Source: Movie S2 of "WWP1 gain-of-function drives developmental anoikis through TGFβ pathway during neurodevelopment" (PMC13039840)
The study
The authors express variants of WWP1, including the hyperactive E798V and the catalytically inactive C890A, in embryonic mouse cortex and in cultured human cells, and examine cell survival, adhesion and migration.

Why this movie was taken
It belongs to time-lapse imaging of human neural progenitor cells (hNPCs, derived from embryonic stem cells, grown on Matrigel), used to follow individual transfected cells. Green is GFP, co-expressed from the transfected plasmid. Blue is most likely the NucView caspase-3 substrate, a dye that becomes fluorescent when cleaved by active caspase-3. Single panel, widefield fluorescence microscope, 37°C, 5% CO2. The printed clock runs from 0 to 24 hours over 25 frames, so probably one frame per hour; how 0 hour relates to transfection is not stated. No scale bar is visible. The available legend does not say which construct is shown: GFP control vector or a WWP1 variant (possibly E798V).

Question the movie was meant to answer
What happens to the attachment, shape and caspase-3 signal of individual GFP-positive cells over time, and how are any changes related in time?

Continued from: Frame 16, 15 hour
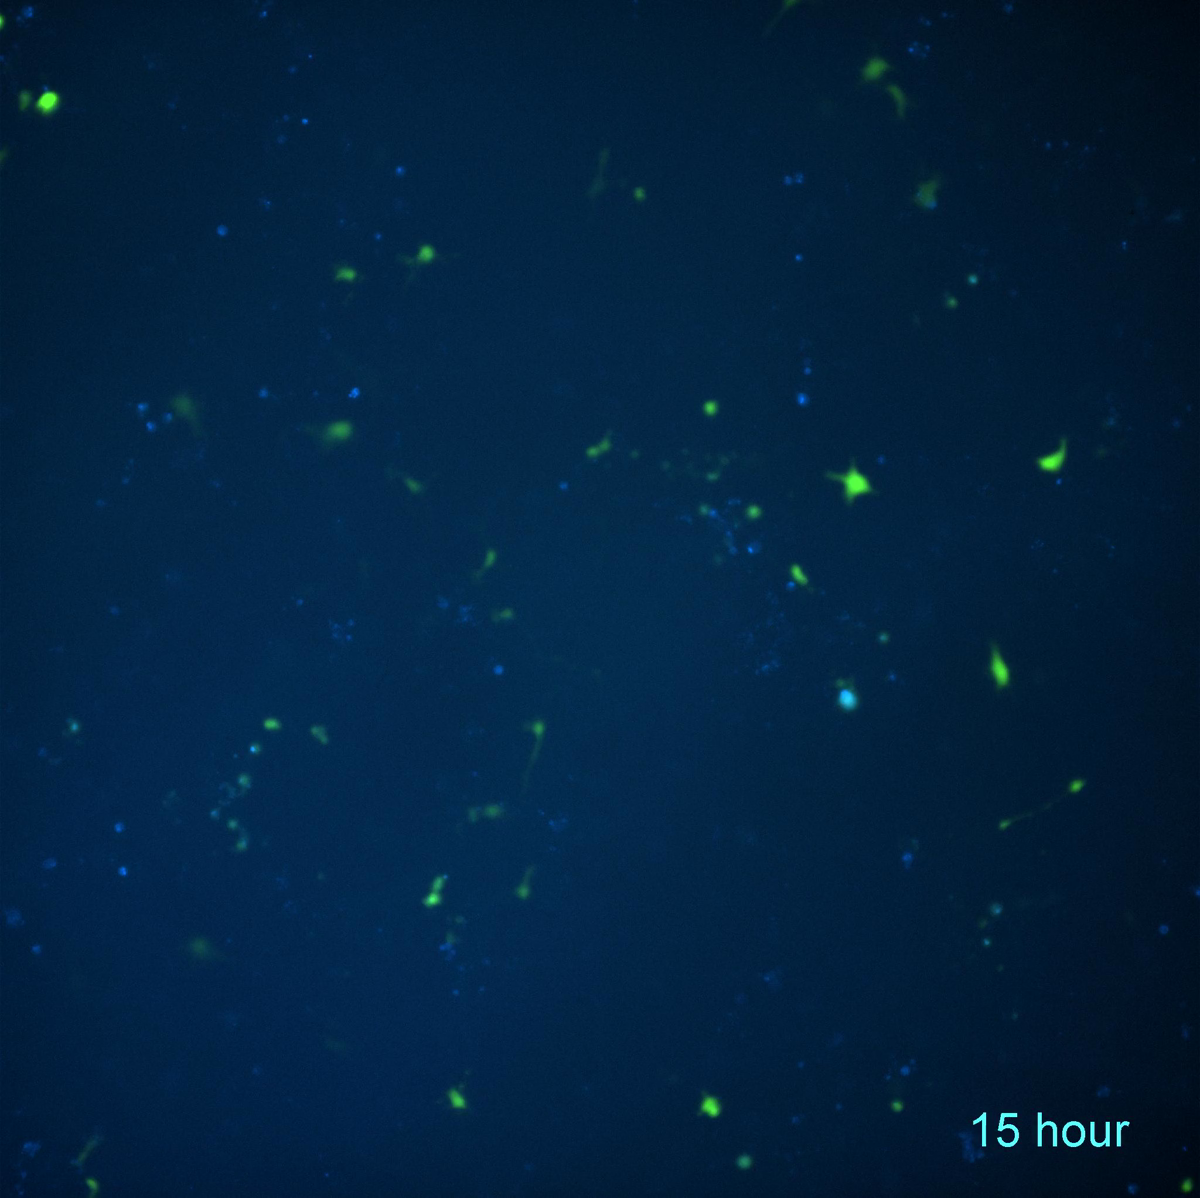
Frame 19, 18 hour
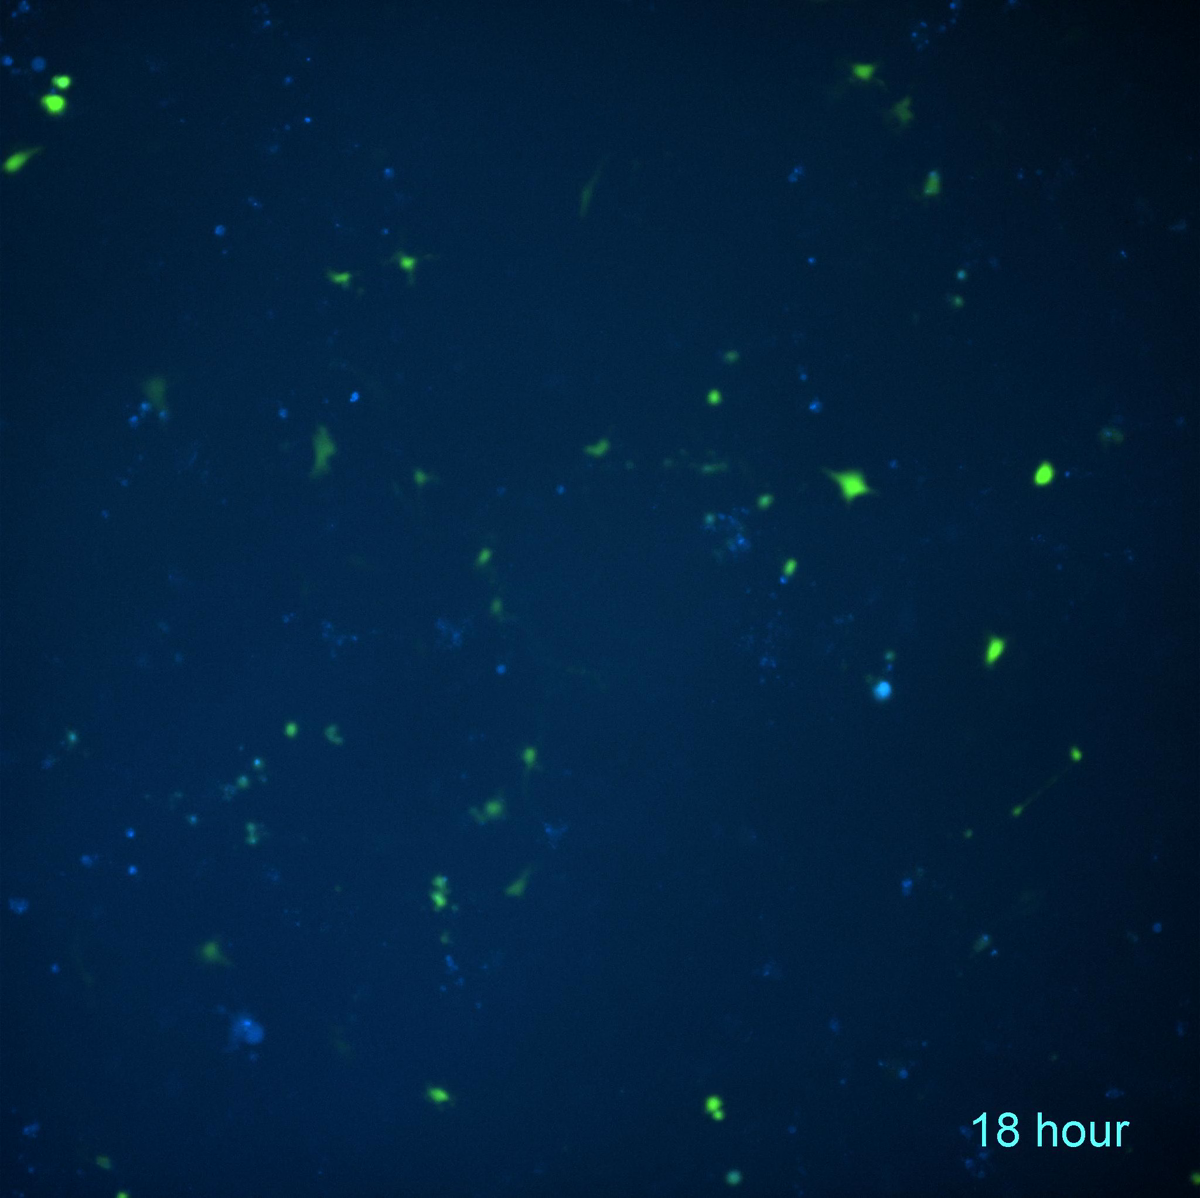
Two of the bright attached progenitors now let go of their shape while staying in place, again before any caspase signal. The bent cell draws in its process within an hour and is a smooth, brighter oval by 17 to 18 hours. The broad, tailed cell retracts more slowly, turning and shortening by 18. Actomyosin contraction with weakening adhesions would explain both, but the broad cell has re-spread from a compact state before, so neither is committed to death yet.

Elsewhere adhesion holds: the angular neighbour stays spread, and a fainter cell changes from a rounded body into a broad, angular one. The two bodies joined by the fine process shift together again at almost constant spacing, favouring one mechanically connected unit.

Two compact cells that lay apart until about 12 hours now sit as a two-lobed, caspase-negative pair. The lobes come from cells meeting, so they are not evidence of division or blebbing. Next to another compact cell, a small round GFP-bright body with weak caspase signal appears at 17 to 18 hours, probably a detached dying cell coming to rest. The detached double-positive cell drifts on with strong caspase signal and little GFP left, as expected for a dead cell retaining nuclear dye.

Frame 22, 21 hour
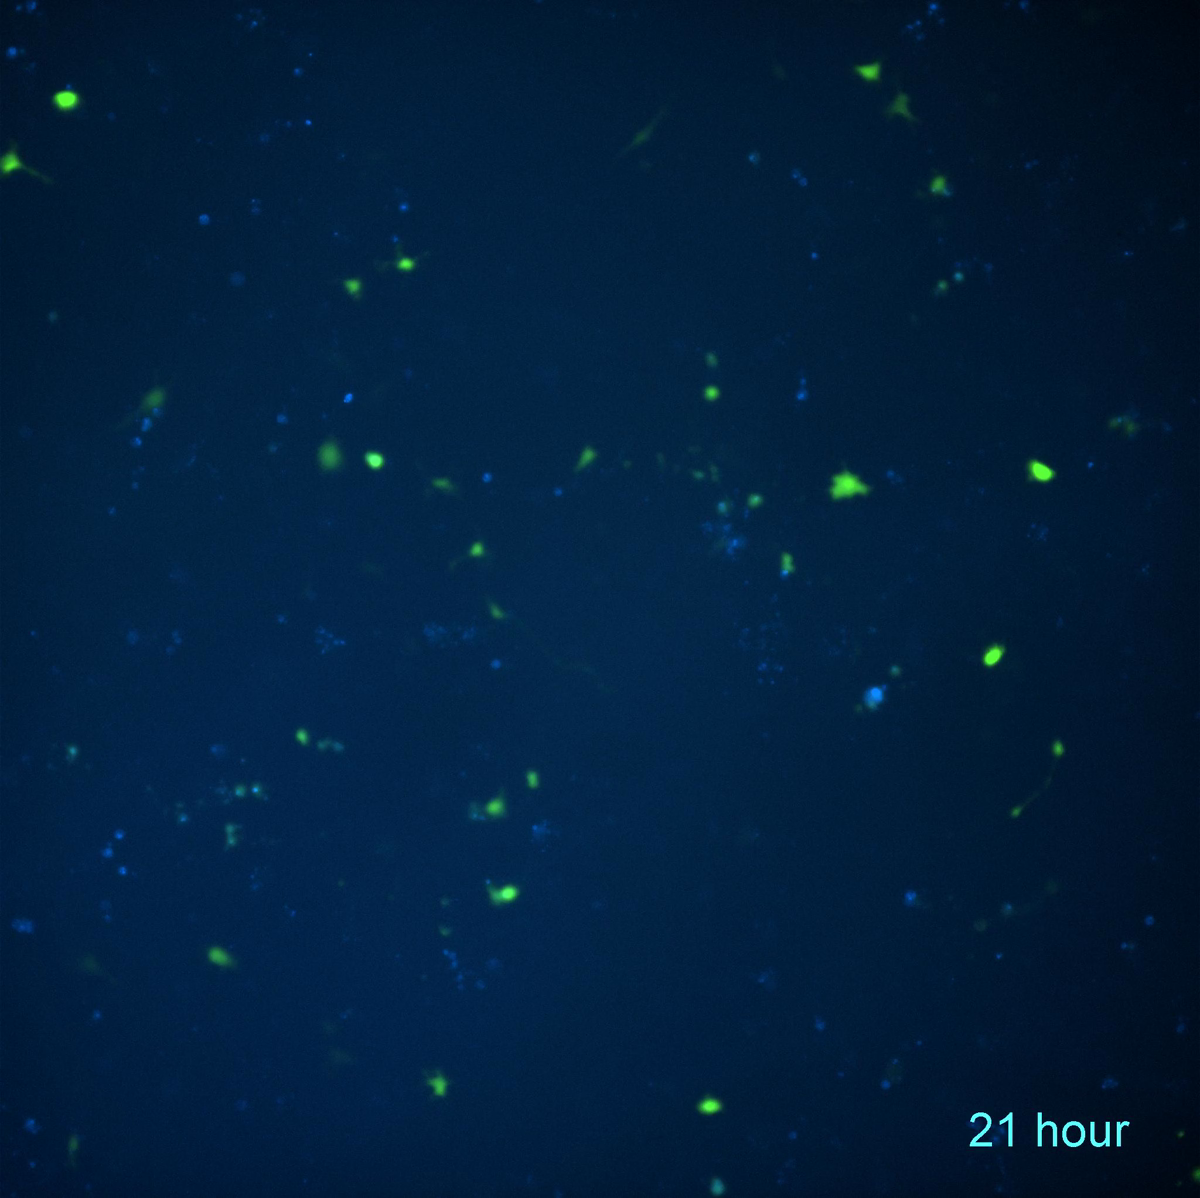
Both bright progenitors that had begun contracting are now rounded but still caspase-negative. The broad cell keeps its taper until 20 hours, then becomes a smooth oval by 21; the formerly bent cell has stayed oval for several hours. Neither has drifted, so some attachment probably remains. The pair of compact cells looks like a single oval by 21 hours, so they overlap or adhere closely.

The small round cell with weak caspase signal leaves its resting place by 19 hours, stays almost still to 20, then moves about 13 of its own widths by 21. Only fluid could carry it that far, so it is detached, yet its GFP stays bright, suggesting an intact membrane.

Some small GFP fragments beside compact cells show more caspase signal relative to GFP, though GFP loss could unmask weak signal. The doublet's remains, weakly caspase-positive, meet a tapered cell by 19 to 20 hours and form a compact, lobed mass at 21. Adhesion, debris uptake or chance overlap could explain this.

The angular cell stays spread, and another extends a long process. The fine process between two bodies now bends, suggesting reduced tension. The detached double-positive cell becomes irregular, probably as its remains break down.

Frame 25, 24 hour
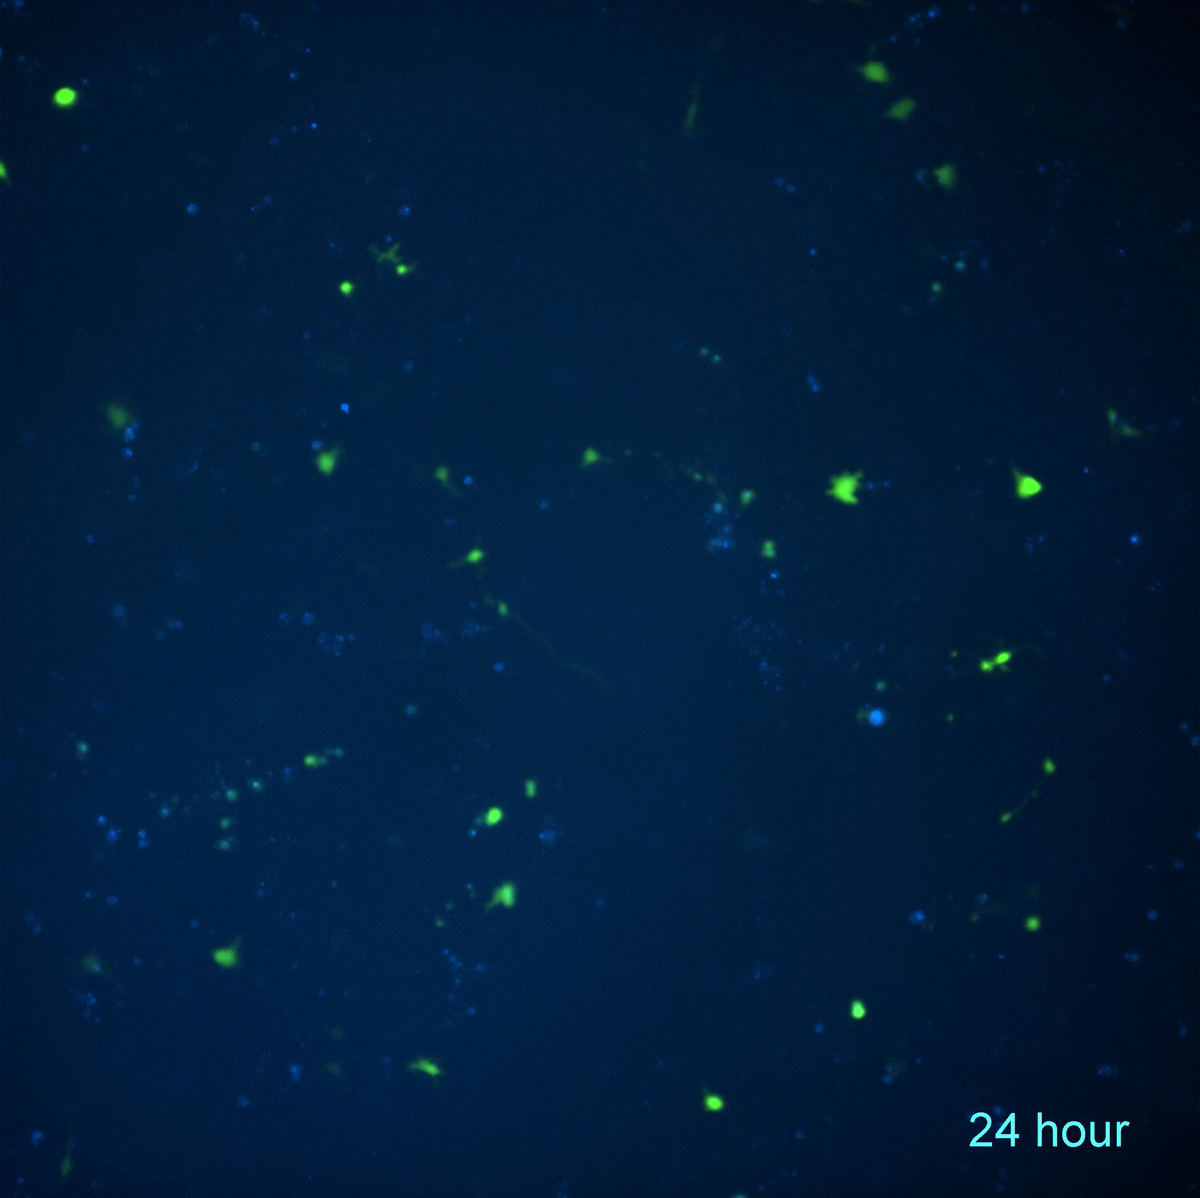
The two rounded bright progenitors now diverge. One breaks up between 21 and 22 hours, trailing GFP-filled pieces that form a beaded string by 23; by 24 it is two small lobes with scattered fragments, still without clear caspase signal. Apoptotic monocytes form beaded protrusions that exclude nuclear DNA (PMC4490561), so a DNA-binding reporter could miss such pieces, but the silent main lobes leave the pathway open. The other stays smooth until 23 hours, then puts out pointed edges by 24, so rounding was reversible there and did not mark commitment to death.

The round, GFP-bright detached cell is carried about 13 to 17 of its own widths each hour, far too far for crawling. It keeps a weak, steady caspase signal throughout, so it does not show loss of grip before activation; its bright GFP suggests a membrane still intact.

The angular progenitor rounds partly, then re-extends corners, while the paired bodies keep their fine process. The older dead cell retains nuclear caspase dye with almost no GFP. Across the culture, caspase-positive bodies have about doubled since the start, most of them without GFP.

Overall, most followed cells change shape before clear caspase signal, but activation often surfaces near or after breakup. Without a known construct or control, WWP1 cannot be assigned as the cause.

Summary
Human neural progenitors stay spread on Matrigel by coupling integrin adhesions to actin. Adhesion loss can trigger caspase-3, and caspase-3 can also dismantle adhesion. GFP-positive cells followed several courses here. Some fragmented by 3–6 hours with the reporter silent at first; pieces of two of them became caspase-positive within hours, others never clearly did. A doublet was already rounded, with weak caspase signal in one lobe, at 0 hours; that lobe brightened by 2 hours and was lost by 5, and its partner stayed weakly positive. A bright elongated cell shortened at 7 hours, was compact by 9, appeared displaced with rising signal at 11 and was strongly double-positive at 12. It then lost most of its GFP but kept caspase signal to 24 hours, probably as dye bound to DNA in a dead nucleus. Another round cell, weakly caspase-positive but bright in GFP, was carried across the field from 18 to 24 hours. Other cells survived contraction: a broad cell re-spread by 12 hours, although it rounded again by 21 and fragmented soon after. Its oval neighbour re-extended edges at 24 hours, and an angular cell stayed attached throughout. Caspase-positive bodies about doubled over the day, from roughly 110 to 230. Weakening adhesion and actomyosin contraction would probably explain the shape changes.

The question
The movie answers this partly. The usual visible order was retraction or rounding first, then loss of attachment or fragmentation, with caspase signal around or after that step, or never clear. The elongated cell shows this best: spread at 6 hours, compact at 9–10 with at most a trace of signal, displaced with clear signal at 11, strongly positive at 12. The doublet cannot give an order, because it was rounded and weakly positive from the start; its lobe was lost only after activation. The drifting cell was already weakly positive when first seen. The broad cell fragmented at 21–24 hours with a silent reporter, and rounding did not always lead to death. Hourly sampling, reporter lag and faint signal prevent a firm claim that adhesion loss causes caspase activation. The companion recording, whose construct is also unnamed, likewise shows bright cells rounding and fragmenting with a silent reporter, with about half as many caspase-positive bodies at the start. No effect can therefore be assigned to WWP1.

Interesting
1. Rounding was reversible. The broad cell recovered by 12 hours, a faint contracted cell re-extended a process by 15, and the oval neighbour re-extended edges at 24, so commitment may come after contraction. I am fairly sure of the shape changes, less of the mechanism. Imaging paxillin and F-actin every few minutes, with and without ROCK inhibition, would test it.

2. Several cells fragmented before any clear caspase signal, and only some pieces became positive later. Beaded apoptotic protrusions can exclude nuclear DNA (PMC4490561), and a DEVD caspase reporter lagged annexin V in fibroblasts (PMC5261025), so sparse DNA or reporter lag could explain this, as could caspase-independent death. The pattern is clear, its cause is not. A FRET caspase sensor, a membrane-integrity dye and a caspase inhibitor would separate these.

3. Of the nine brightest GFP bodies at 0 hours, seven broke up, detached or lost a lobe, whereas several fainter cells were still spread at 24; the bright angular cell was an exception. Higher plasmid dose might be harmful. Confidence is low, because few cells were tracked and compaction itself raises brightness. Survival could be compared with integrated GFP across many cells carrying the empty vector, E798V or C890A.

